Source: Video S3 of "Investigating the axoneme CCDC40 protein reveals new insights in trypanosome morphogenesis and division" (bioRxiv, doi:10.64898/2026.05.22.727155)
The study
The authors tag the axoneme protein CCDC40 in cultured procyclic Trypanosoma brucei, deplete it by tetracycline-inducible RNAi, and examine flagellum structure, flagellum assembly, cell shape and division.

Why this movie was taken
Intraflagellar transport (IFT) is the machinery that builds flagella, and the authors wanted to examine it in cells with and without CCDC40. Live CCDC40 RNAi (1-500) cells express mNeonGreen::IFT81, a fluorescent reporter of IFT, shown in white on black. Top row, labelled "- Tet": non-induced control. Bottom row, labelled "+ Tet 48H": RNAi induced for 48 h. In each row the left panel is a field with several cells and the right panel is a zoom on one cell. Recordings lasted 30 s with 100 ms exposure; no clock is printed, and the file contains repeated frames, so playback speed relative to real time is uncertain. Scale bars 5 µm in all panels, drawn at different sizes.

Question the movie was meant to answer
How does the IFT81 signal behave over time in the flagella of non-induced and CCDC40 RNAi-induced cells, and does it differ between them?

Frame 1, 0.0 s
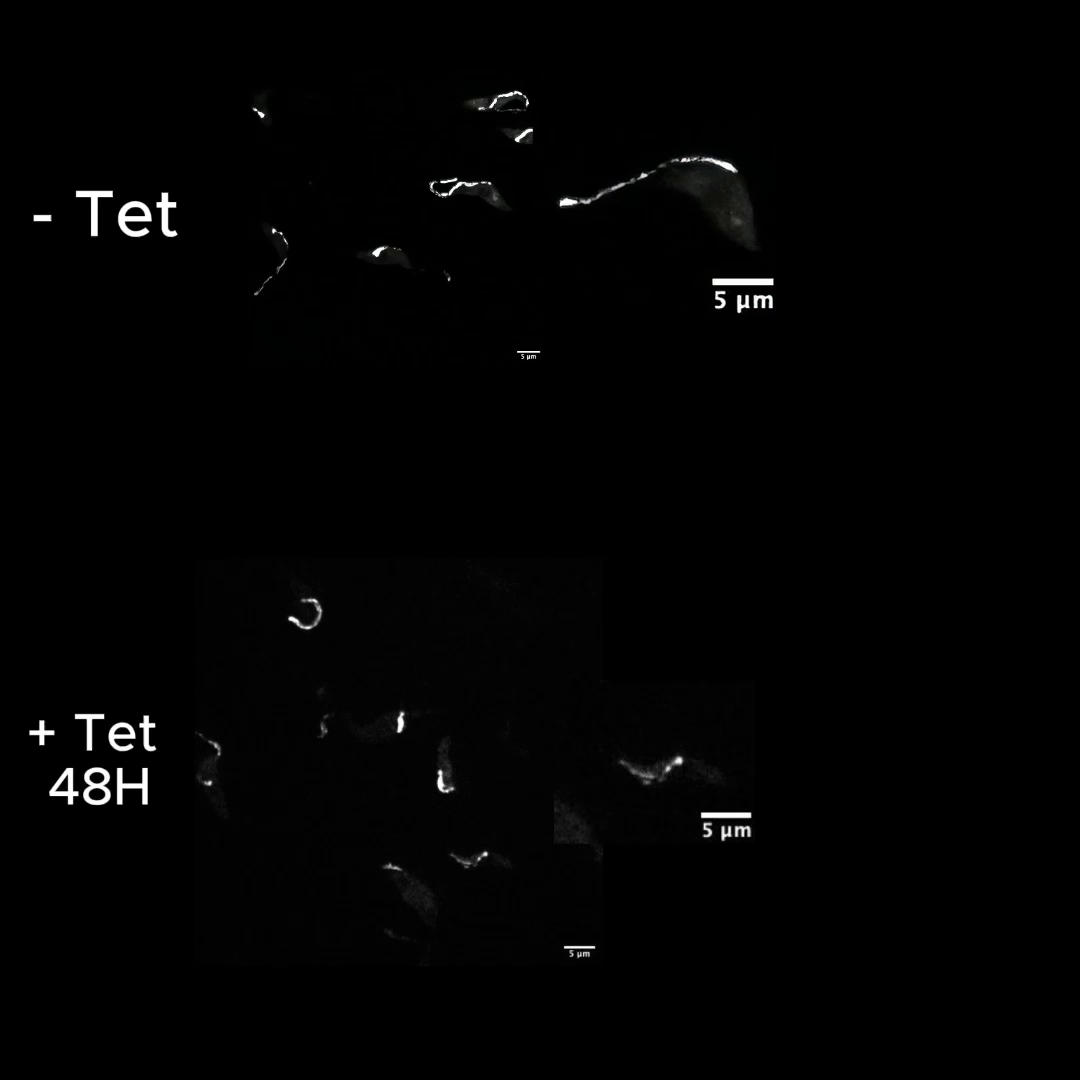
Each procyclic trypanosome builds one flagellum, or an old and a new one before division, that emerges from the flagellar pocket near the posterior end and runs along the body toward the anterior. IFT81 is part of the IFT-B complex and, with IFT74, helps carry tubulin. Other work shows that kinesin-2 drives IFT trains to the tip, where the axoneme grows, and dynein-2 returns them. CCDC40, with CCDC39, forms the axoneme's 96-nm ruler, which positions inner dynein arms and the nexin-dynein regulatory complex. The experiment asks whether trains still enter and travel when that scaffold is depleted.

In the enlarged control cell, mNeonGreen::IFT81 lines a flagellum of roughly 15 µm in uneven patches, probably trains. It is concentrated beside the cell body, consistent with the basal pool, and again at the far tip, where trains turn around; the cytoplasm holds only faint signal.

After 48 h of RNAi, IFT81 still occupies flagella, so depletion has not excluded it. The enlarged cell's labelled flagellum follows a curve of about 8 µm, with its brightest spot next to the body, probably the base. Along its middle, IFT81 lies on two lines about 0.6 µm apart, which is wider than an intact axoneme. The doublets may have splayed apart, although movement or two overlapping flagella could look similar. The signal is dimmer, but display scaling may differ. One frame cannot show transport.

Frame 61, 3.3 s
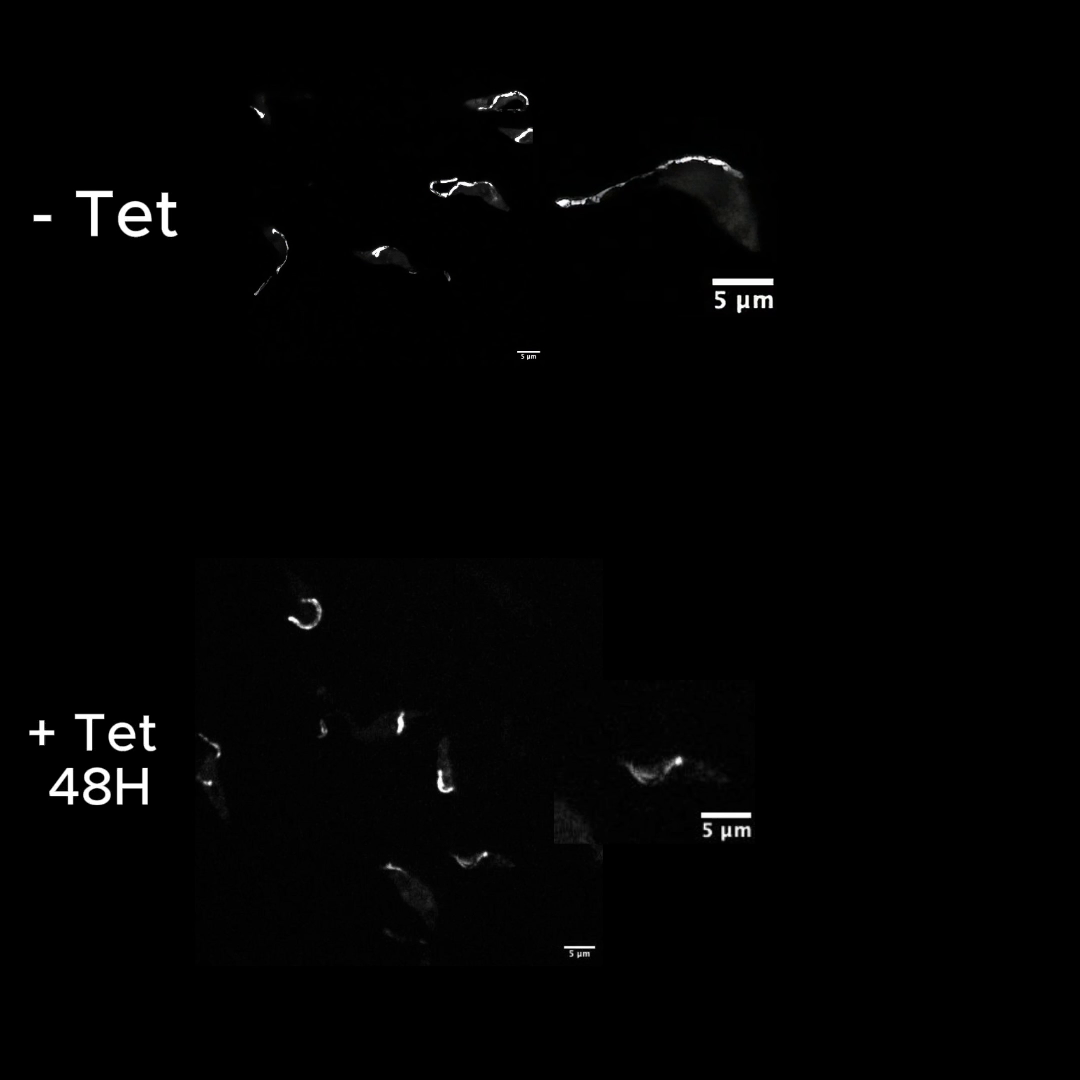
In the control cell, IFT is running. An IFT81 patch on the distal half of the flagellum advances steadily by about 3.5 µm, from mid-flagellum to just short of the tip, in some 3 s of playback, as kinesin-2 would carry an anterograde train; the flagellum itself barely moves. Fainter streaks closer to the base shift the other way at roughly twice that rate, as expected of the smaller, faster trains that dynein-2 returns. The tip stays bright throughout, as expected if arriving trains are dismantled and reloaded there. The stretch beside the body breaks into separate patches, so it probably holds closely spaced trains, not only the basal pool I suggested earlier.

In the enlarged induced cell, the bright spot stays in place next to the body and the two IFT81 lines also keep their positions, so motion blur does not explain them. A broad patch moves along the outer line from near the base to beyond mid-flagellum, away from the spot. This is a train travelling on a flagellum that appears split, so IFT still runs in at least this cell after CCDC40 depletion.

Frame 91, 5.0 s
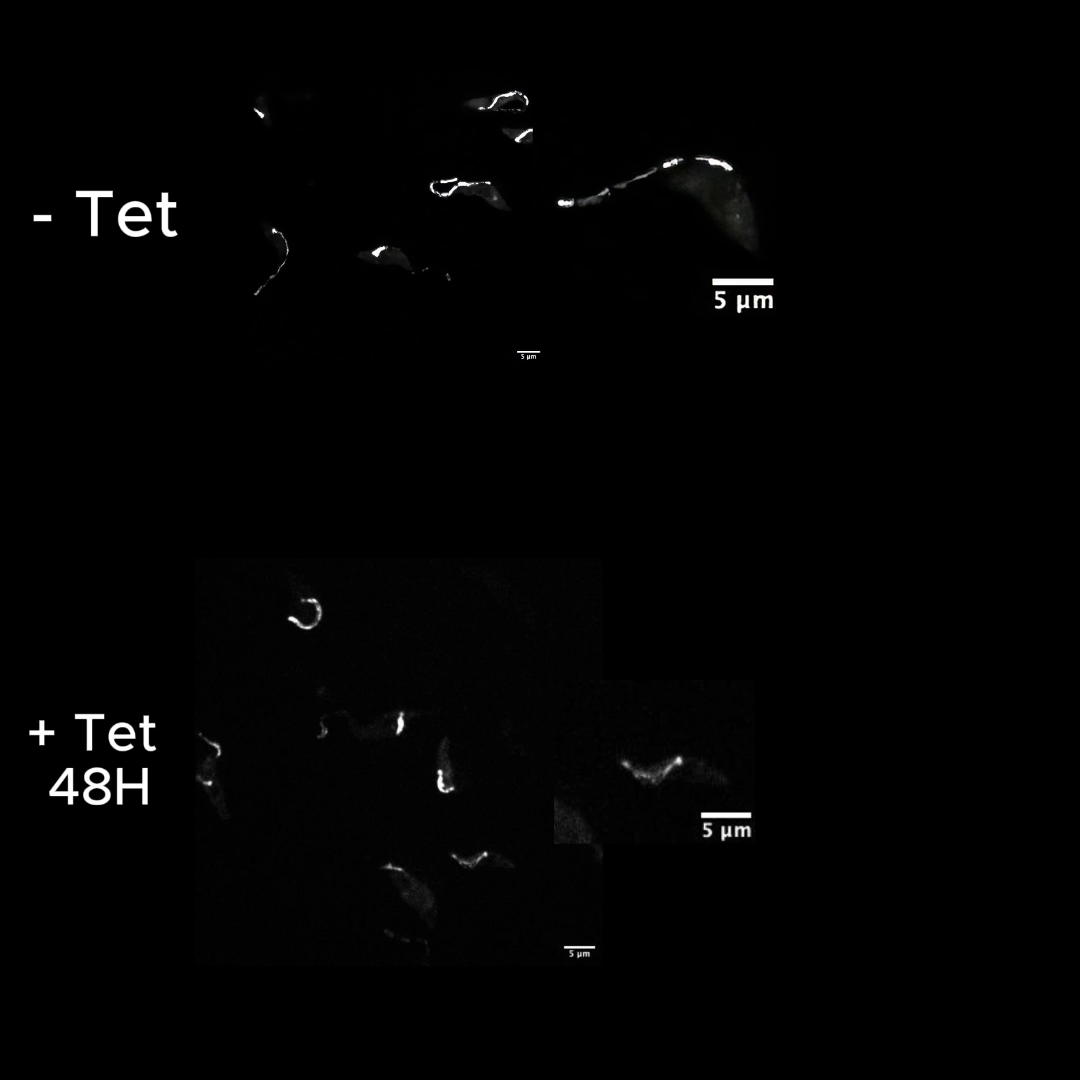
A new train leaves the crowded proximal stretch of the control flagellum as an earlier one reaches the tip. The signal beside the body opens into two blocks because the more distal block starts to move outward, by about 1 µm, leaving a dark gap behind it. At the tip, the bright accumulation first lengthens to about 2 µm, as the train seen advancing at 3.3 s runs into it, and then shortens to about 1 µm. The last micrometre stays almost as bright, so this is mainly the train merging into the tip, not yet material being sent back.

In the enlarged induced cell, the train on the outer line completes its run. It has covered about 5 µm at roughly 1.3 µm per second of playback and now lights up the far end, which was dim before. IFT81 is therefore bright at both ends because a train has just arrived at the tip of a flagellum whose axoneme looks split. In the same field, a flagellum at the lower edge carries separate patches moving from the body toward its far end, so outward transport continues in more than one induced cell.

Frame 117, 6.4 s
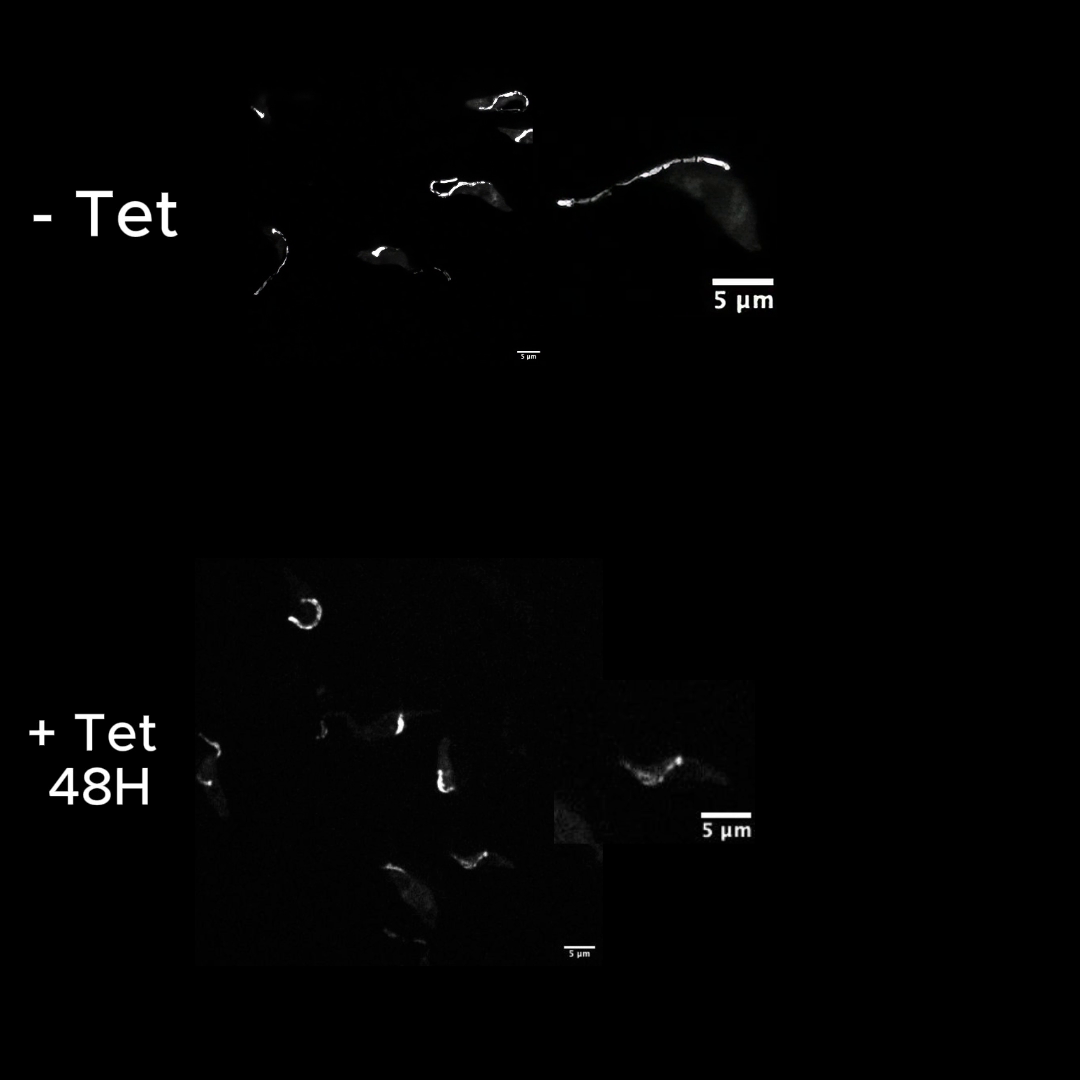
A train appears to leave the crowded proximal stretch of the control flagellum. The more distal of the two IFT81 blocks beside the body extends along the flagellum, its leading edge advancing about 2 µm toward the tip, while the gap behind it fills with new signal. The steady advance points to anterograde, kinesin-2-driven movement, with further trains following, although merging blocks could exaggerate the displacement. The flagellum hardly shifts, so bending does not explain it. The block nearest the flagellar base stays bright and in place, as a replenished pool would. The tip also remains loaded, so exchange there continues without visible depletion.

In the enlarged induced cell, the far end dims within about a second of the train's arrival, as if its material were dispersed or sent back. New patches leave the body-side spot and others advance along the two lines, so transport continues behind it. In the flagellum at the lower edge of the induced field, a single train crosses about 6 µm at roughly 1.7 µm per second of playback and reaches the bright far end. The curled flagellum keeps its patches in place, so induced flagella are not all equally active.

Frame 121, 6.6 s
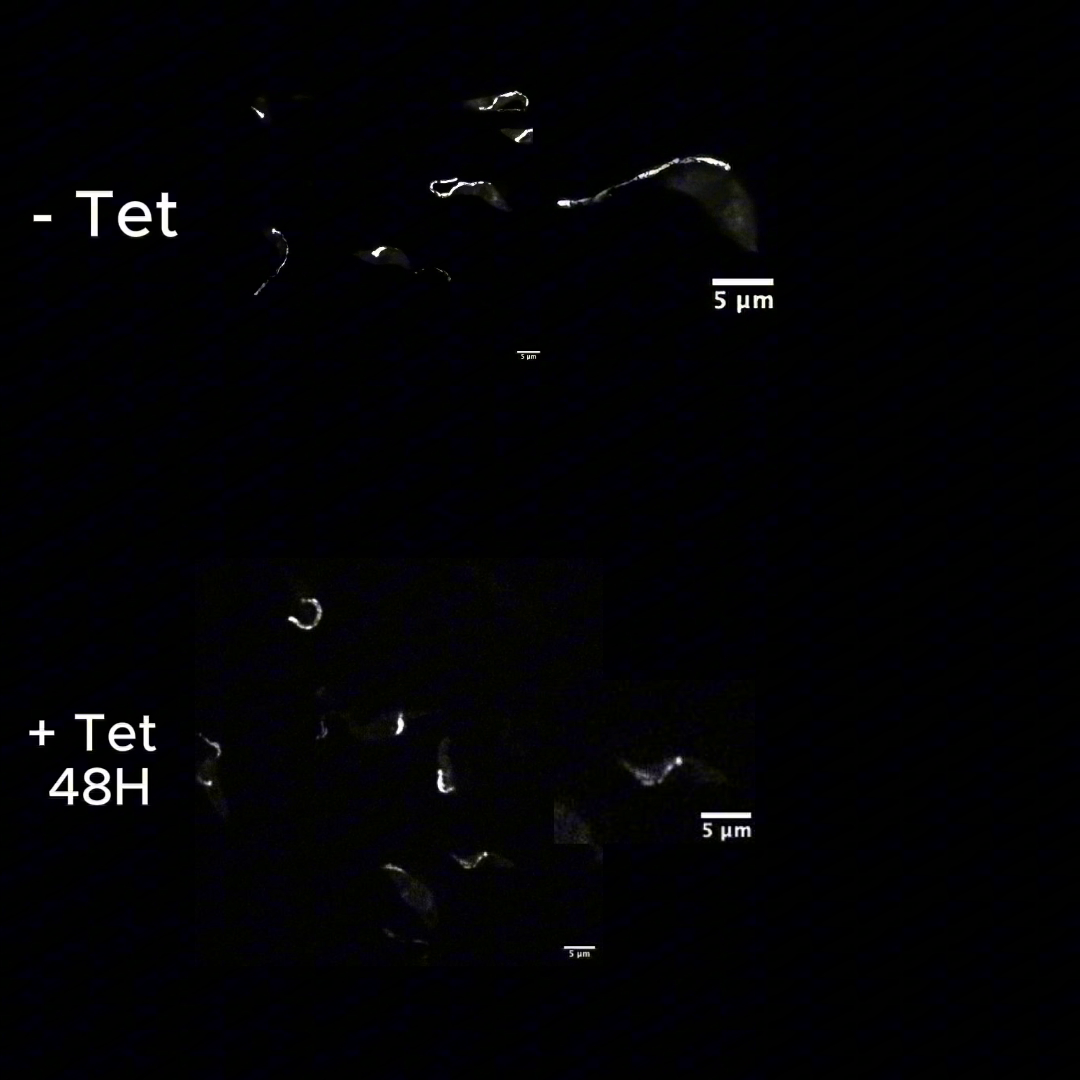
IFT81 distribution is little changed over this brief interval, so the control flagellum still looks like a track with trains in transit between loaded ends. The tip and the stretch beside the body both stay bright. Between them, the proximal block lengthens slightly tipward across the narrow gap ahead of it, and the mid-flagellum patch shifts by perhaps half a micrometre in the same direction. Both suit anterograde trains continuing outward, and the shift is what the train that left the proximal stretch would cover in this time, though it is close to frame-to-frame variation and the image was re-encoded here.

In the enlarged induced cell, IFT81 keeps its body-side spot and its two lines, and the curled flagellum keeps its patches. This interval is too short to add to the transport already seen after CCDC40 depletion.

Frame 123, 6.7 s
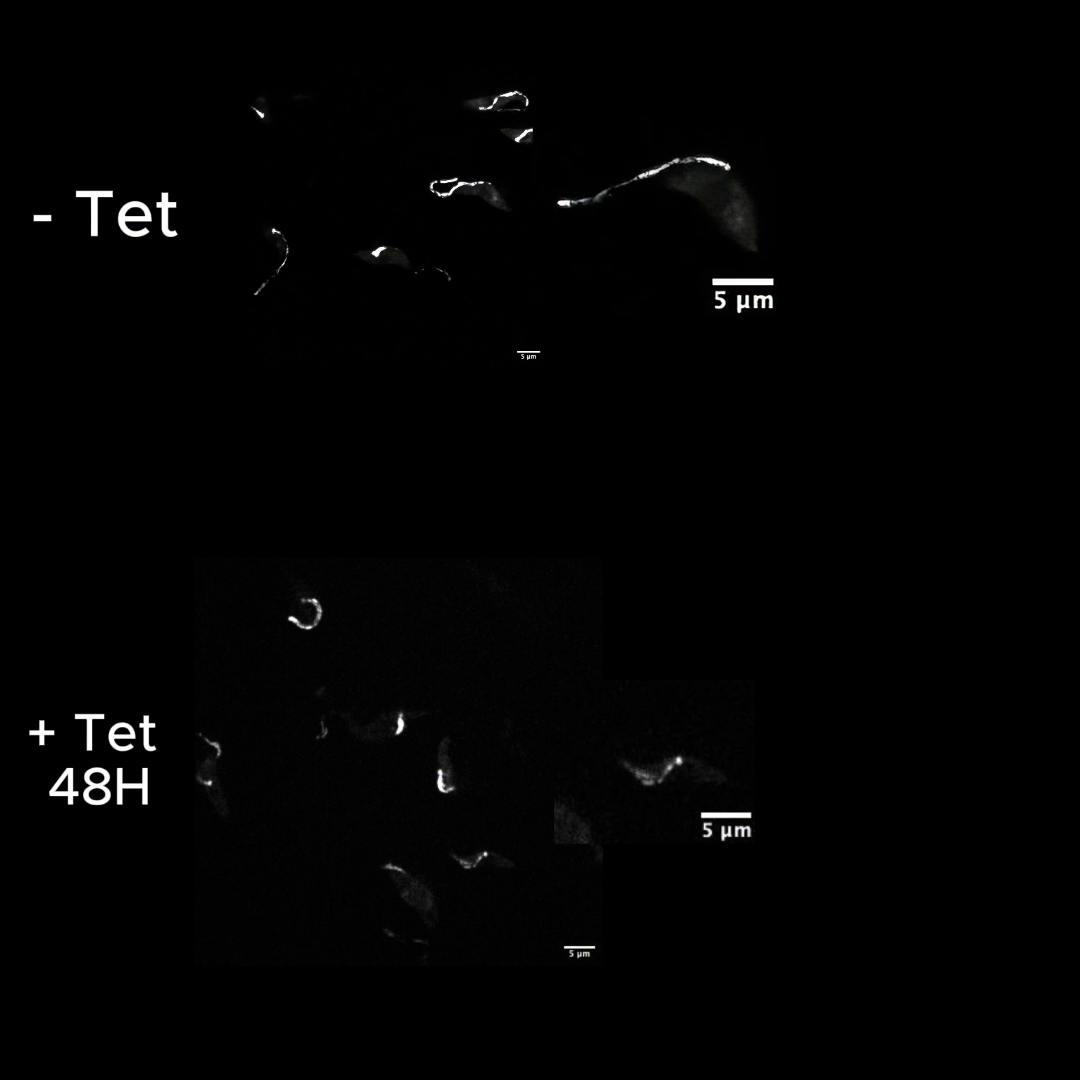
IFT81 shows no redistribution in either condition, because both frames appear to show the same recorded image; whether trains are moving cannot be read from it. In the control cell, the tip, the sparse middle and the crowded stretch beside the body keep their pattern. The slightly cleaner background comes from video encoding and does not mean that cytoplasmic IFT81 has fallen.

In the induced field, the curled flagellum still carries a row of separate IFT81 patches, with one end brighter. Its steady shape makes these patches unlikely to be motion blur, so IFT material is probably organised into clusters after CCDC40 depletion. These patches have kept their places while trains ran in neighbouring flagella, so they may be stalled or slow. The enlarged induced cell keeps its body-side spot and split IFT81 lines.

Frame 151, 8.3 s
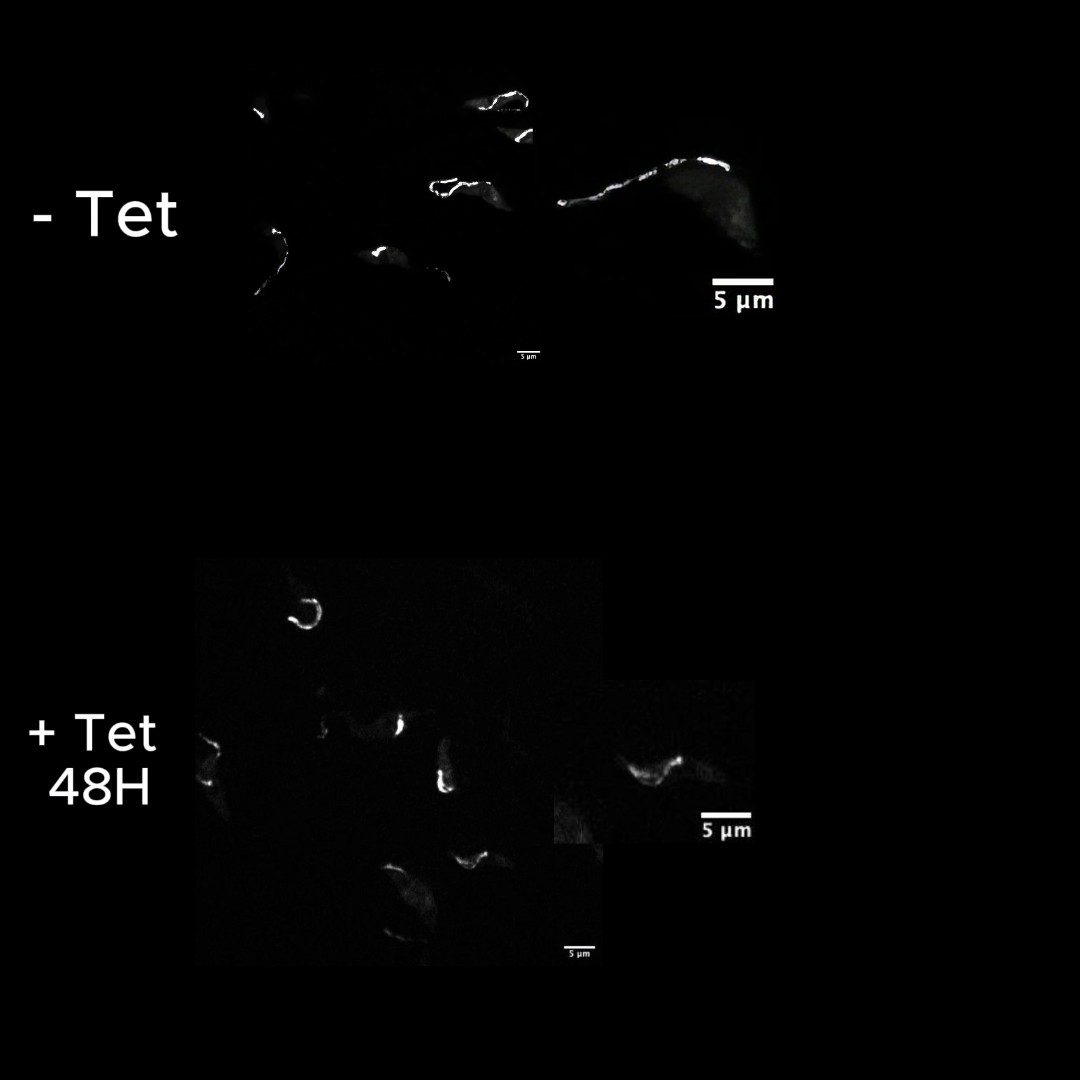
IFT material spreads outward along the control flagellum, best explained by a burst of anterograde trains. The nearly continuous IFT81 signal beside the body breaks into several segments. The front of the mid-flagellum signal advances roughly 2-3 µm tipward, pulling ahead of a slower second group, while a gap opens behind the departing material and the block nearest the base stays bright. This supports a basal pool that releases trains in groups, which then separate because they travel at different speeds.

The tip now really loses material. Its last micrometre dims to little more than half while no new train has yet reached it, as expected if delivered IFT81 is dismantled and returned by dynein-2, though I cannot trace a departing train here.

In the enlarged induced cell, patches advance along both IFT81 lines toward the far end and fresh material leaves the spot, while the lines hold their positions. In the lower-edge flagellum a second train is about to reach the far end, which grows brighter as its cargo arrives. Outward IFT thus persists after CCDC40 depletion; the curled flagellum still keeps its patches in place.

